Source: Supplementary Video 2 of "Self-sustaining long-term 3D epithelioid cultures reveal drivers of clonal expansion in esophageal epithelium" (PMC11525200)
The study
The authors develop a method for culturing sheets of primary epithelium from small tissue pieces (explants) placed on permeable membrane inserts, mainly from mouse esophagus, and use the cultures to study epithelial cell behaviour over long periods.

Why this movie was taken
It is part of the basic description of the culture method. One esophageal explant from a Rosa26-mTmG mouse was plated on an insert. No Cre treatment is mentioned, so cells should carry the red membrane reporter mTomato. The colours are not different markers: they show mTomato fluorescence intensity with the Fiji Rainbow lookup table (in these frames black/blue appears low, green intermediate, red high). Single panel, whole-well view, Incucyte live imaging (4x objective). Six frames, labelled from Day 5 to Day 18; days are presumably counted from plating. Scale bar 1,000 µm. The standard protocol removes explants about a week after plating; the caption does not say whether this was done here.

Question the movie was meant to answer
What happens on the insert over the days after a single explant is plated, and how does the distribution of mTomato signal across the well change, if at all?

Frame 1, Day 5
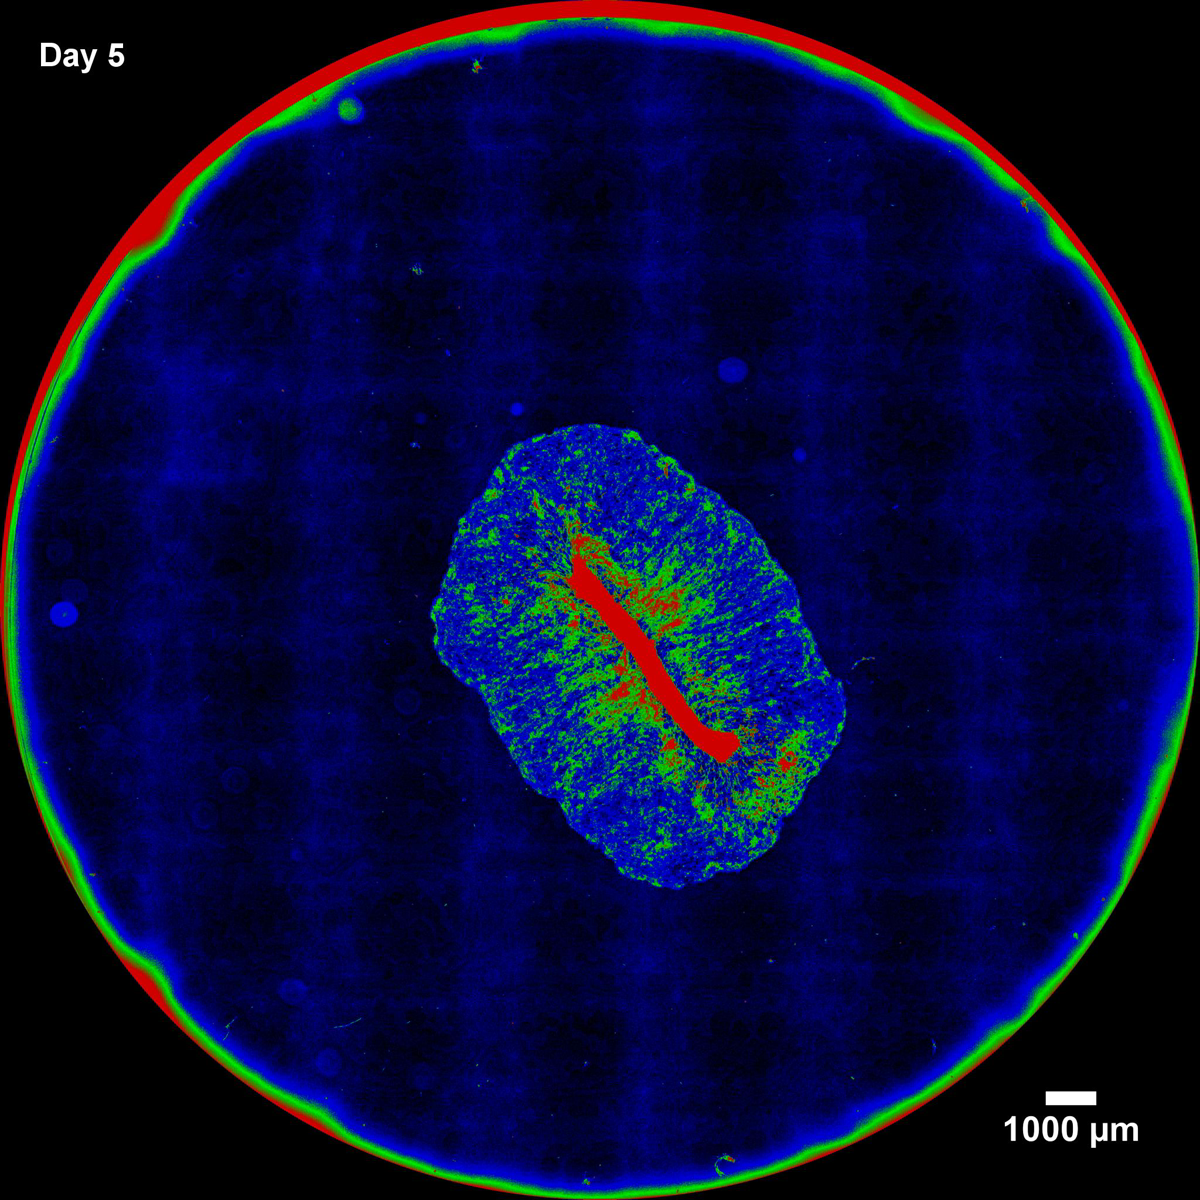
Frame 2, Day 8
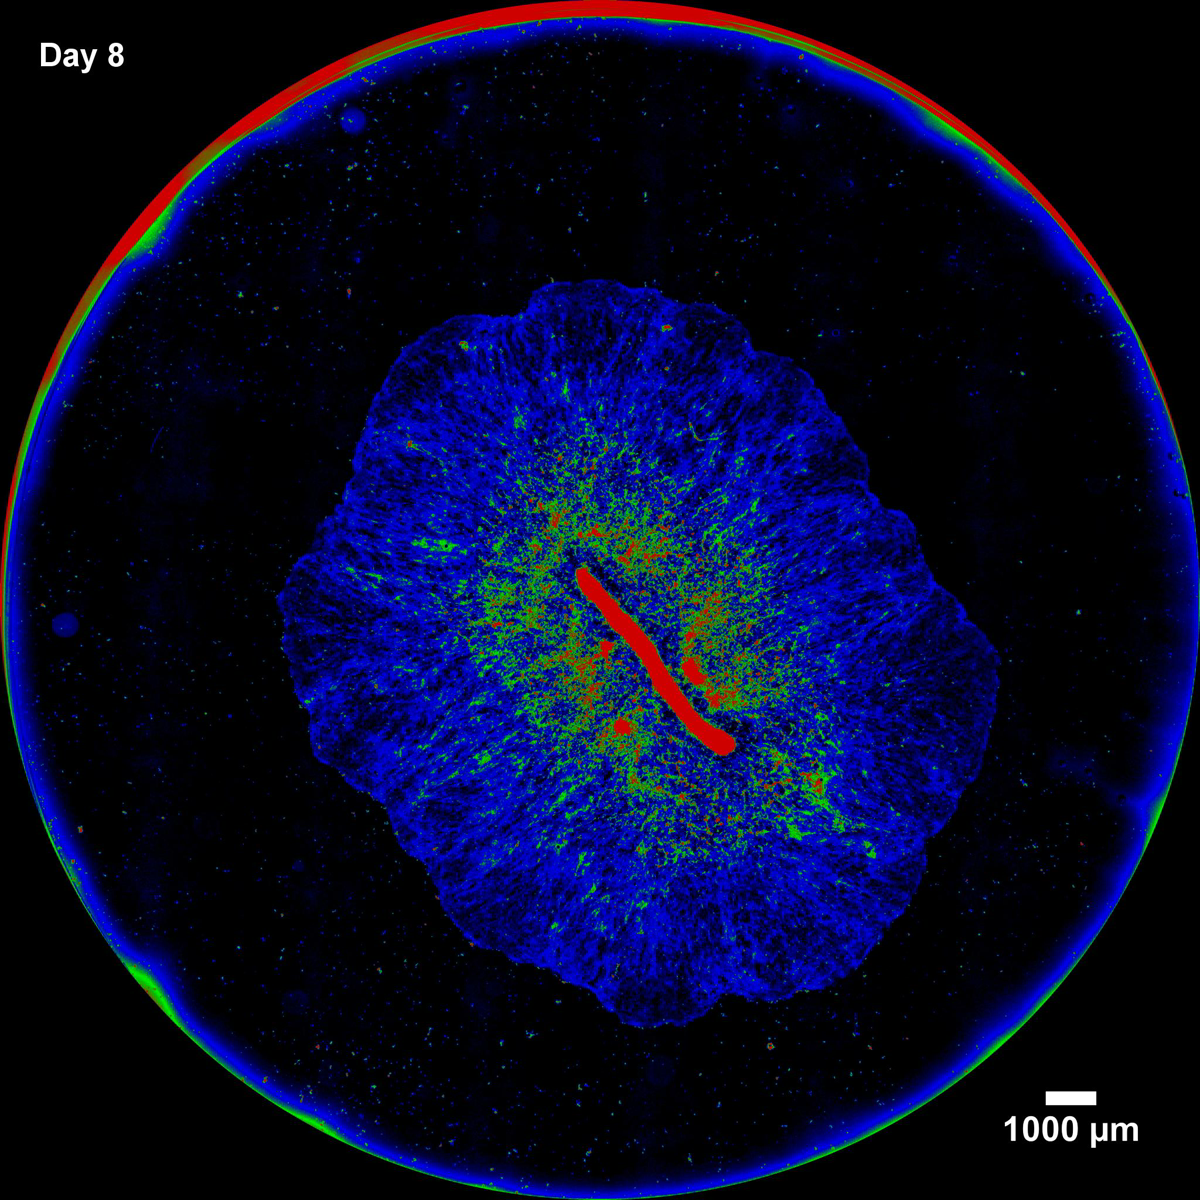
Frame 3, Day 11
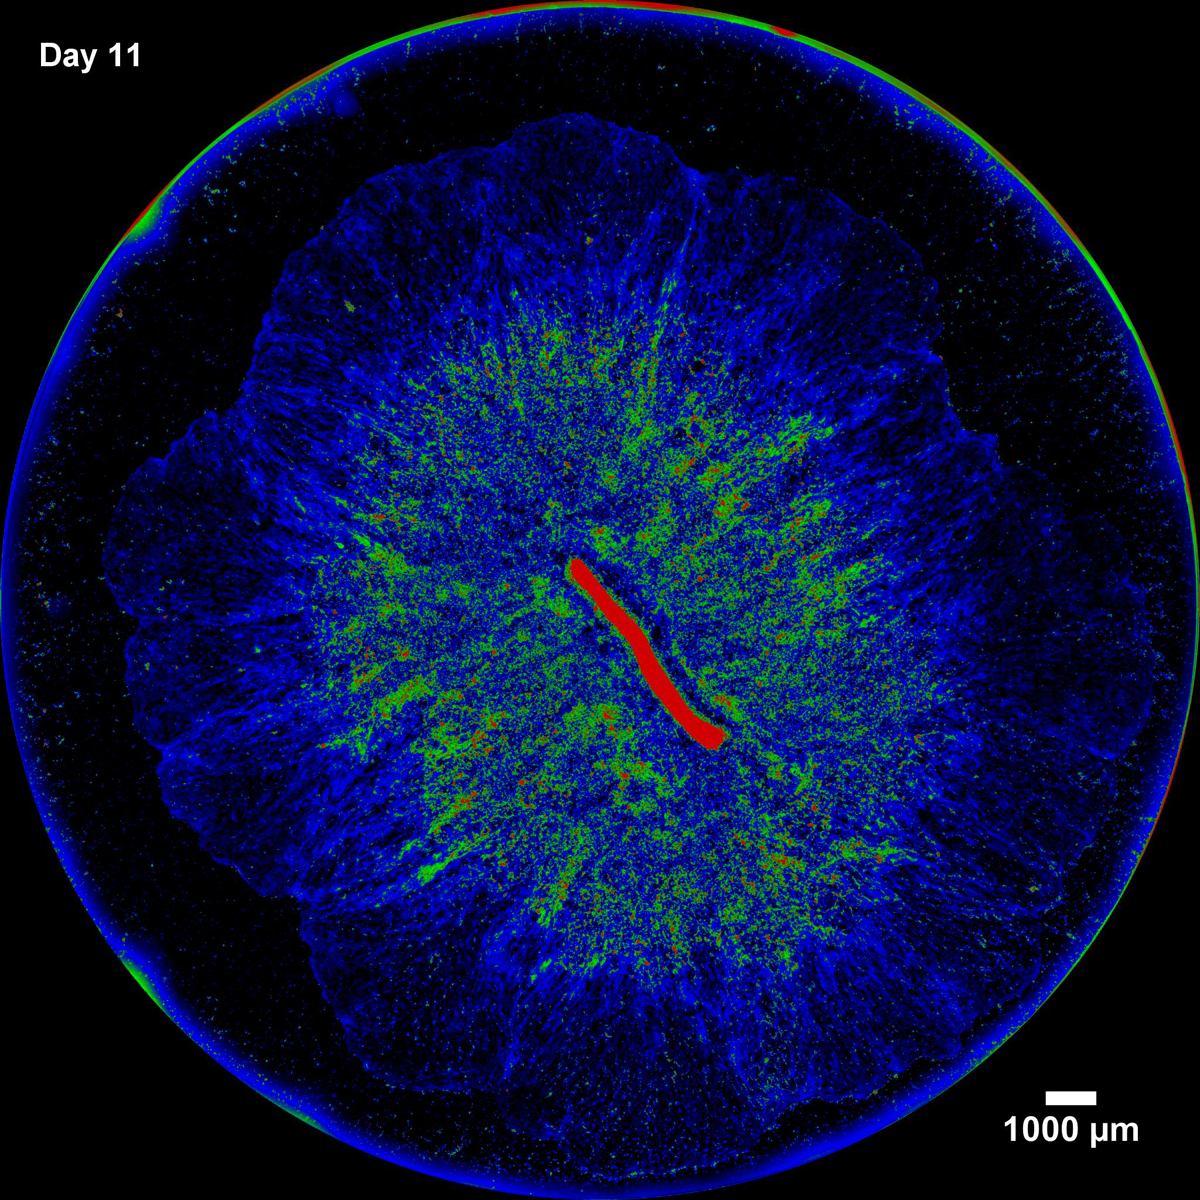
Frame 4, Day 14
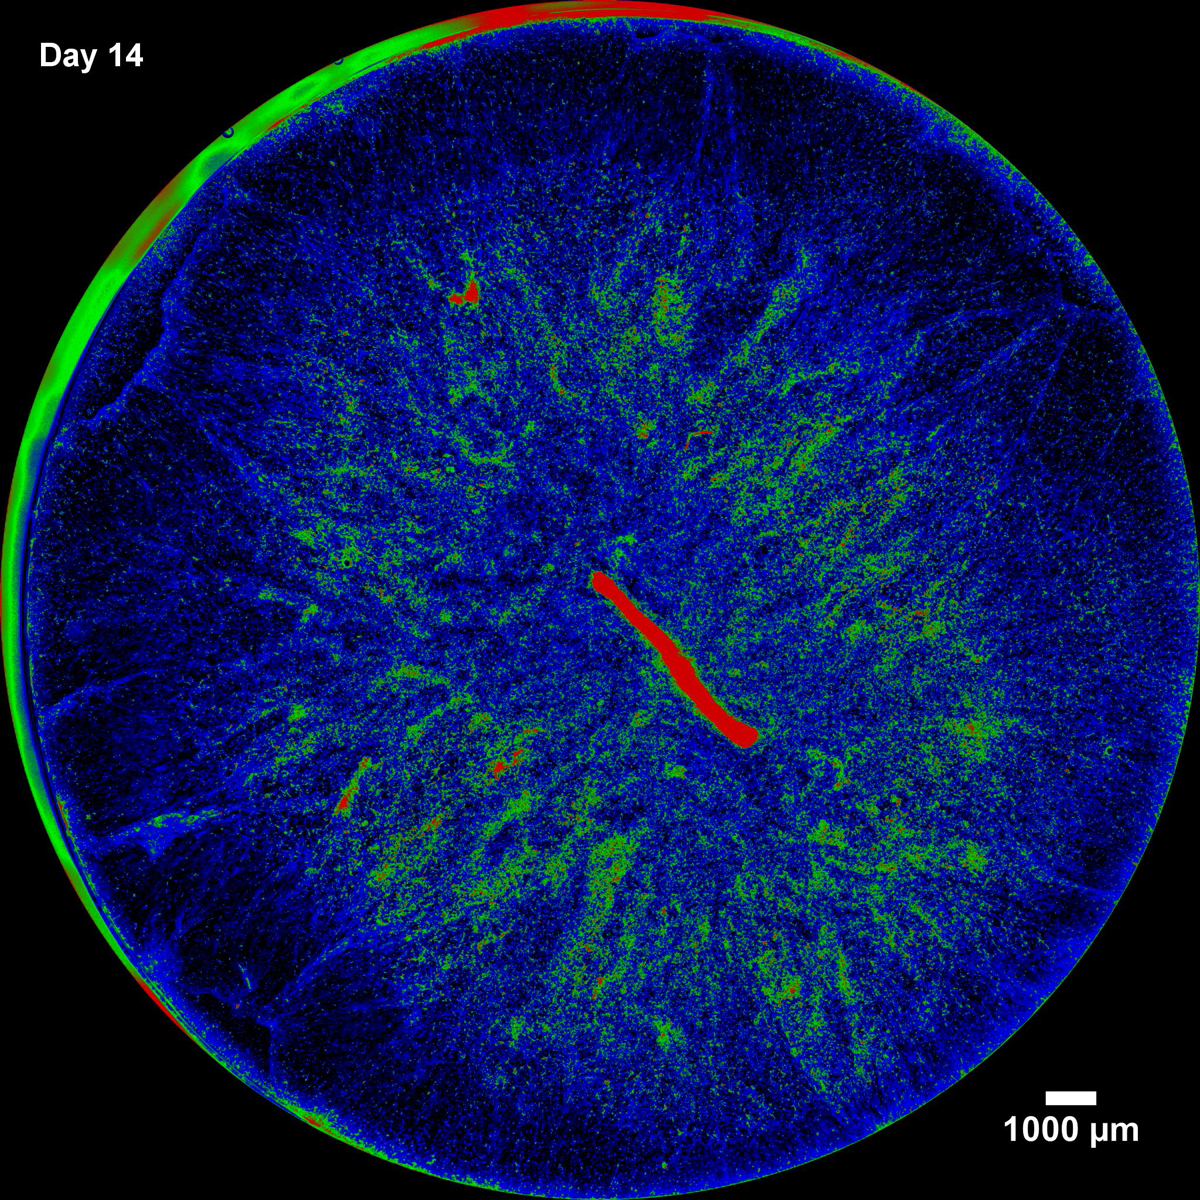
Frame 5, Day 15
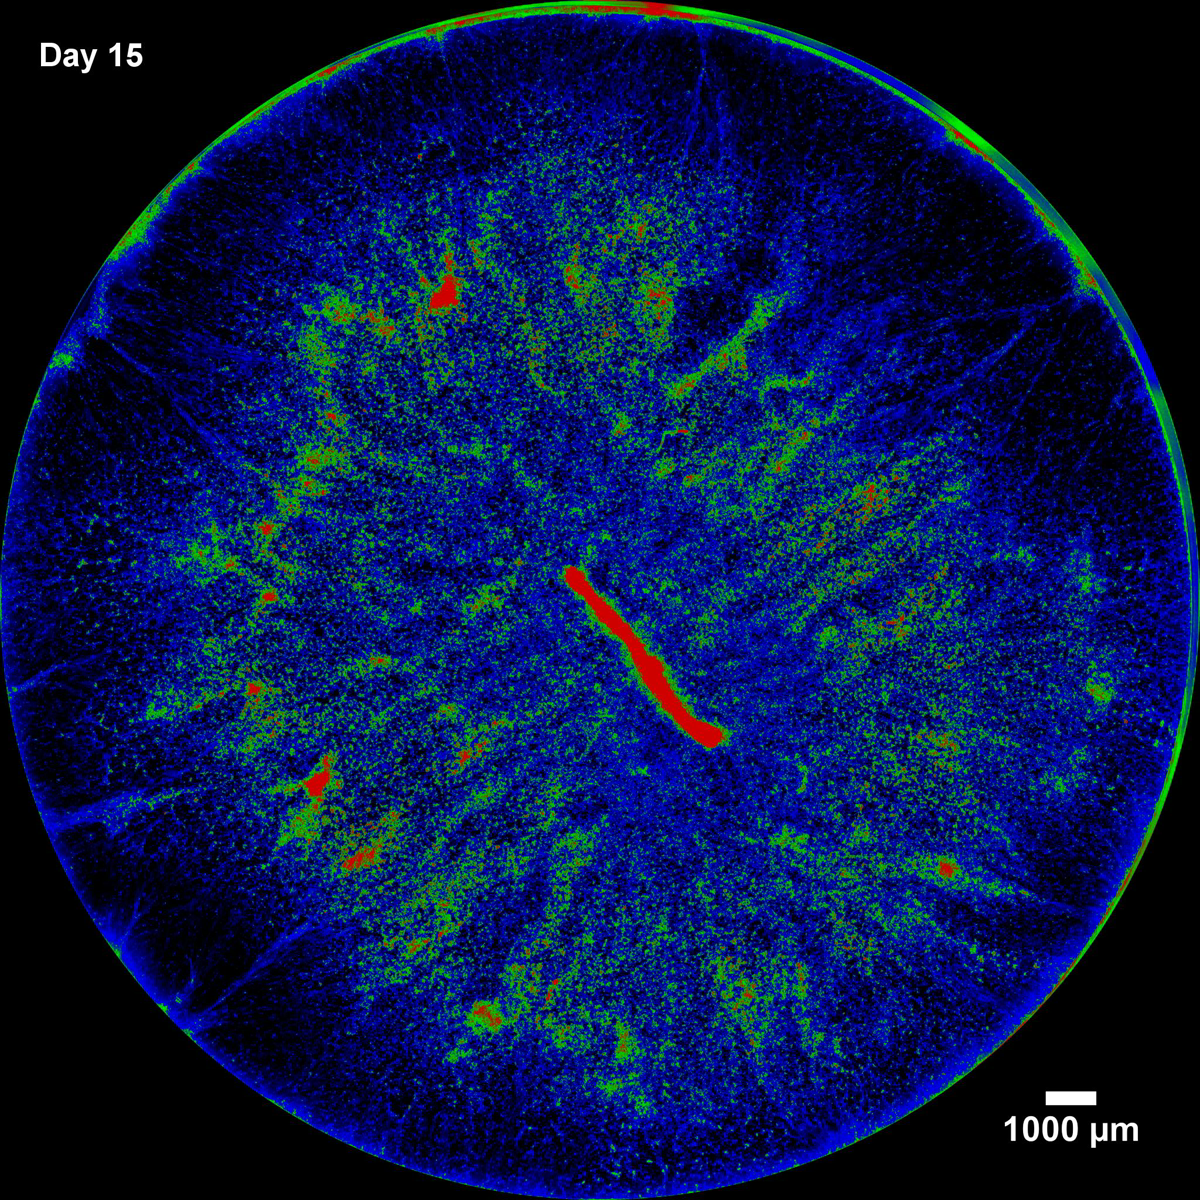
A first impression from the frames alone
The Day 15 arc of strong patches roughly retraces the sheet margin of Day 8. Seen: by eye, the Day 15 patches on the left follow the shape of the Day 8 margin, including its outward bulge, and lie about 0.3-1.2 mm outside it. On Day 11 the step from weak fans to stronger streaky sheet lies near the same line. The match is looser elsewhere; some patches on the right fall inside the old margin. Inference: the sheet may keep a growth ring, for example a former edge zone whose cells differ in density, matrix or differentiation, or a record of a medium change near Day 8. The ring could also simply be a densification front that happened to be there on Day 15. The interior pattern is stable from Day 11, but carry-over from Day 8 was shown only near the explant.

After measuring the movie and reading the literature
Bright arc does not specifically mark Day 8 edge
In the one culture filmed, an arc of bright tissue on Day 15 lies near the sheet's Day 8 edge on the left of the explant but not on the right, and outlines from other days fit it about as well, so the match does not show that the sheet stores a growth ring.

The tests that would decide this cannot be run: there is one insert, no stain, no known medium-change date, and cells at the Day 8 edge cannot be followed. What can be tested is whether the Day 15 arc fits the Day 8 edge better than it fits other outlines. It does not do so consistently.

An oesophageal explant sends out a thin, fast, lobed sheet, and tissue behind the edge becomes brighter in membrane tomato; the paper labels that brightness as cell thickness. After alignment on the tissue, the arc seen by the first reader is real on the left. In 6 of 6 left sectors the Day 15 peak sits 0-1 mm outside the Day 8 edge. In the 5 measurable right sectors it never does. Of 35 left patches, 20 lie outside the old edge and 16 in the stated 0.3-1.2 mm band; only 3 of 15 right patches lie outside.

The left match is not special to Day 8. The sheet grows as nested copies of itself, and its Day 8 and Day 11 edges share fine lobes (r=0.82). Patch scatter about the Day 8, Day 5 and Day 11 outlines is 26.7, 27.0 and 26.3 px. For sector peaks, Day 8 ranks behind Day 11 in one binning, first in another and last in a third. Fine lobes of the arc do not match those of Day 8 beyond chance (r=0.13, p=0.20). Synthetic patches tied to within 0.2 mm of the line would have been recognised in 96% of runs, but a looser tie of 0.6 mm in only 46%.

Nothing is seen to stay at that line. The bright zone's border lies just inside it on Day 11 and well outside on Days 14 and 15, and no peak is there on Days 11, 14 or 18.

Several measurements go against a tidy account. The arc lies about 2 mm inside the moving border, so it is a band behind it, not the border itself. The Day 15 bright outline does share lobes with the Day 8 edge (r=0.46), although the Day 14 outline does not (-0.36). The one-sidedness and the extra brightness are unexplained, and the interior reads dimmer on Day 15, which exaggerates the band.

The nearest opened paper describes interior density patterns decoupled from edge motion, with memory of initial size; keratinocytes also leave laminin trails, so a trace is conceivable. None of the papers opened shows a former-edge ring. Verdict: real one-sided arc, unspecific match, growth ring unsupported but not excluded.

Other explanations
1. Stored ring at the Day 8 edge (about 10%). For: 6 of 6 left sectors peak 0-1 mm outside it; Day 15 bright outline shares fine lobes with it (r=0.46, p=0.00); 10 Day 14 patches lie at mean offset 0.2 px; Day 8 wins at 15-degree binning; tissue is static Day 14-15 (18 of 18 reliable matches at r=200 and 260 px, median shift 0). Against: 0 of 5 right sectors; no consistent advantage over other outlines; no peak there on Days 11, 14, 18; patch offset drifts 0, 18, 48 px on Days 14, 15, 18. Untested: whether Day 8 edge cells stayed put; reliable matches fall to 7 of 18 at r=140 px and 1 of 18 at 200 px for Days 8-11. A loose tie with jitter of 30 px, about the scatter seen, would be picked out in only 46% of synthetic runs, so my test cannot exclude a loose ring.
2. Display, focus or illumination as main cause (about 12%). For: the arc becomes a ring in one day, while the inner plateau drops 1.08 to 0.82 and then reads 1.70 on Day 18. Against: 14 of 28 Day 15 patch sites were already in the top tenth for their radius on Day 14 (median percentile 0.89; Day 11 0.66).
3. Medium-change record (about 3%). For: protocol medium change at day 7 and then every 3-4 days. Against: several changes should give several rings; dates for this insert are unknown and the explant was left in.
4. Unrelated local thick patches, such as density clusters or shedding cells (about 5%). For: patchy everywhere. Against: 6 of 6 adjacent left sectors align.

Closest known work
Nearest: PMC7498264 (passages opened). Same: in expanding millimetre-scale epithelia the interior density pattern is decoupled from edge motion and keeps a memory of initial size. Differs: hours-long unstratified monolayers; no ring at a former edge.
PMC11525200 (source, opened): same images; brightness read as thickness; no comparison of arc and earlier margins.
PMC7283219 (passages opened): explant corneal sheets jam with thickening and stratification over two weeks; no whole-sheet map or ring.
PMC6413940 (passages opened): limbal explant outgrowth on inserts, end-point area, layers and thickness.
PMC3341393 (passages opened): migrating keratinocytes leave laminin-332 on their trails and the deposited matrix slows migration; makes a matrix trace conceivable, but shows no sheet-scale ring.
PMC11258421 (abstract opening only): keratinocytes form high/low density patches.
Left as new: nothing established; only a one-sided coincidence in one insert.

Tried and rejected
Explant-mask registration replaced by tissue-texture registration; one run gave no output. First idea that the arc is simply the border of the bright zone was dropped after measuring it 1.3-2 mm inside that border. Arc-ridge fine-shape match to the Day 15 bright outline (r=0.50) is partly circular, same frame. Fits to explant-distance contours and rim circle on whole outlines were inconclusive, and a circle gave the least residual (14.8 px against 23.7 for Day 8) for the ridge over 80-260 deg, although worst over 110-230 deg. Best free circle for 28 patches: SD 33.8 against 30.4 px for Day 8. Rotational null for whole Day 8 outline: 0.06 left, 0.16 right, 0.03 overall; other outlines similar. Tracking beyond about r=140 px failed for Days 8-11 and beyond about 200 px for Days 11-14 (10 of 18 at 200, 1 of 18 at 260), while the same tracker matched 18 of 18 at 320 px for Days 14-15.

